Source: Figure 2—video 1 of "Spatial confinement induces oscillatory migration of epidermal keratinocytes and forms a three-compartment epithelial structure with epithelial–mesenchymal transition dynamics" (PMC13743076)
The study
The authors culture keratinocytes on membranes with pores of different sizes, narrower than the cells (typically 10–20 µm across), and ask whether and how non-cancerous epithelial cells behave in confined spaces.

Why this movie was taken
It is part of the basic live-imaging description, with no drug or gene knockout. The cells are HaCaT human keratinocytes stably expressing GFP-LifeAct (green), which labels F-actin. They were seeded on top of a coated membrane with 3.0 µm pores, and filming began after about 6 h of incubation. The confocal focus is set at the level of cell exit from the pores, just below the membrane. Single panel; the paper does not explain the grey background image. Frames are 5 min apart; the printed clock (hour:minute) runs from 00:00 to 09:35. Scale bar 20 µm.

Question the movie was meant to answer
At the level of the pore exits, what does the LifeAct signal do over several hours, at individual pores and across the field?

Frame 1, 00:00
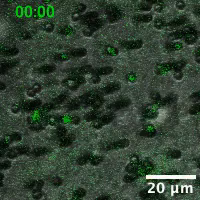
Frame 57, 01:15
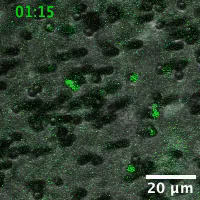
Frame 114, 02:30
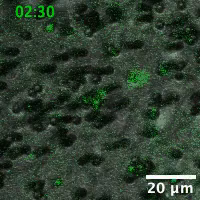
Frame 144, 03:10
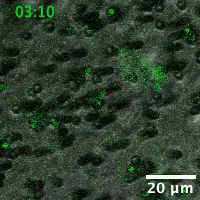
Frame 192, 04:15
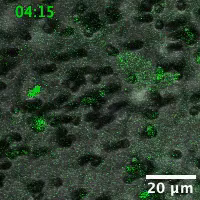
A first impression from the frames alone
A pore that only probes for six hours becomes a long-lived corner once it joins an emerged sheet. Seen: this pore holds bright F-actin at 00:15, 01:15, 04:30, 05:40 and 06:00, with weak or lost signal in between. At 04:30 it is one of the brightest patches in the field, yet it shrinks within minutes. After 06:15, when its actin becomes continuous with the first cell, it stays a tapered or blunt corner of that sheet for more than three hours, although the bore itself goes dark from 09:25. Inference: joining a sheet may turn an unstable protrusion into a stable foothold, by sharing load, supplying membrane and actin, or forming a cell-cell contact. This would be an escape rule based on cooperation between pores. The alternative is that the sheet simply covers the rim afterwards.

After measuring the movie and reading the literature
Pore switched on before joining the sheet
In one pore followed for over nine hours, a flickering skin-cell protrusion became continuously present about 40 minutes before it merged with a neighbouring sheet, so merging did not start its steadiness, but whether merging helped to keep it there afterwards cannot be told.

What cannot be tested comes first. There is one joining event in one movie, cells share one colour, and there is no adhesion or junction marker. No cause can be shown, and the other three movies contain no lasting sheet to repeat it.

Keratinocytes push actin-rich protrusions through 3 µm pores. The first reader proposed that one pore, unstable for six hours, became stable because it joined a sheet that had emerged nearby.

The sequence is real. The pore lights up at the stated times, is dark from about 02:50 to 04:20, and flares at 04:30. At 06:10 its lobe and the sheet are separate; at 06:15 they are one, at all four thresholds tried. For 3 h 20 min the sheet's tip then lies at this pore within about 2 pixels, 0.8 µm.

The proposed trigger comes too late. The pore's last dark frame is 05:30 in 11 of 12 measurement settings and 05:35 in the other; the best change point is 05:35. During the next 40 minutes a lobe spread from the pore and its near edge advanced, while the sheet's lower edge made no net advance. Signal at the pore did not rise on joining. A run of eight lit frames has a 13% chance at this pore's earlier rate, so the order of events is likely rather than certain.

Did joining then keep it there? The on/off signal cannot say. A pore that never probed reads lit in 41 of 41 frames once covered, and 5 of 5 points of plain membrane do so in at least 95%. Comparable lobes that had not joined a sheet are split: 3 of 6 lasted to the end and 3 withdrew, including one larger than this. That goes against my simplest reading, that a spread exit is stable by itself, and leaves a maintaining role for joining at about 30%. Two pores at the same sheet's fringe kept blinking, and two beneath it stayed lit; both fit coverage.

The source text reports oscillation and exit with expansion, and I found no account of joining. Its figures could not be opened. The nearest idea in print is that filopodia adhesions mature when a neighbouring lamellipodium cycles against them, on flat substrates.

My reading, at about 55%, is an exit that began on its own, met the sheet and stayed as its corner. Matched lobes that do and do not join, in two-colour cells with a paxillin reporter, would decide.

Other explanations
1. Joining STARTED the stable state (first reader): about 7%. For: no off frame after 06:15 at the main threshold, against off-rates of 0.35-0.38 per frame and dwell of 13-14 min in 29 untouched pores. Against: timing in 1 of 1 event. Two other pores touched by the same sheet still blink: (110,50) on 66% with 11 on-runs, (177,67) on 47% with 8. These touch only its fringe, so they are weak counterexamples. Two others under it read nearly always on, (160,69) 94% and (132,77) 93%, which coverage also predicts.
2. Joining PROLONGED a foothold already begun: about 30%. For: 3 of 6 comparable lobes that did not join withdrew, P1 did not. Against: the other 3 of 6 lasted unaided; P1 never got the chance to withdraw; coverage confounds its signal.
3. Coverage by the sheet contributes to the later 'on' signal: about 85% as a contributor, about 20% as the whole story. For: never-active pore (155,97) goes from 0% on to 41 of 41 frames; 5 of 5 non-pore points under the sheet are on 95-100%, mean 40-49 against P1's 50. Against as the whole: P1 was on before coverage and the edge stops at P1.
4. Pore rim as a physical or adhesive stop for the edge: about 35%, compatible with BEST; untested.
5. Drift, focus change or bleaching: under 5%. Drift under 1 px, background 12-16; P1-P2 correlation before joining 0.22-0.25.

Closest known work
Nearest on the topic: PMC13743076 (source; opened): same movie, oscillation and exit with expansion. Left as new: one described joining of a pore-borne lobe with a sheet, and the corner held at that pore.
Nearest on the idea: PMC4167701 (opened in passages): filopodia adhesions in spreading fibroblasts mature when the nearby lamellipodium cycles and are integrated into the lamellum. Same: a probe gains from a sheet reaching it. Differs: flat glass or gel, integrin reporter, no pores; here a benefit is not shown.
PMC7511357 (opened in passages): protrusions bridge micron gaps between adhesive stripes; no pores, no joining of exits.
PMC12117036 (opened in passages): filopodia promote passage of cancer cells through micropores; no joining.
Abstracts only: PMC12307229 and PMC7265309, leukocytes choosing among pores or retracting protrusions; PMC7862658, filopodial contact stimulates myotube migration.

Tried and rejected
Pore on-time before and after contact as proof of stabilisation: rejected, since a never-active pore and non-pore points under the sheet look the same. My first draft said no comparable unjoined lobe existed; measuring them showed 6, split 3 and 3, which lowered my confidence that exit alone explains persistence. Dimming of the sheet while P1 grew (upper-sheet mean 19 to 13, 05:35-05:50) was small and not claimed. P1-P2 synchrony: weak, not pursued. P2's brief bridge to P1's lobe at 05:40 followed by loss is contact with a lobe, not the sheet, and is not counted. Bright outlier frames made video 3 component sizes unusable.

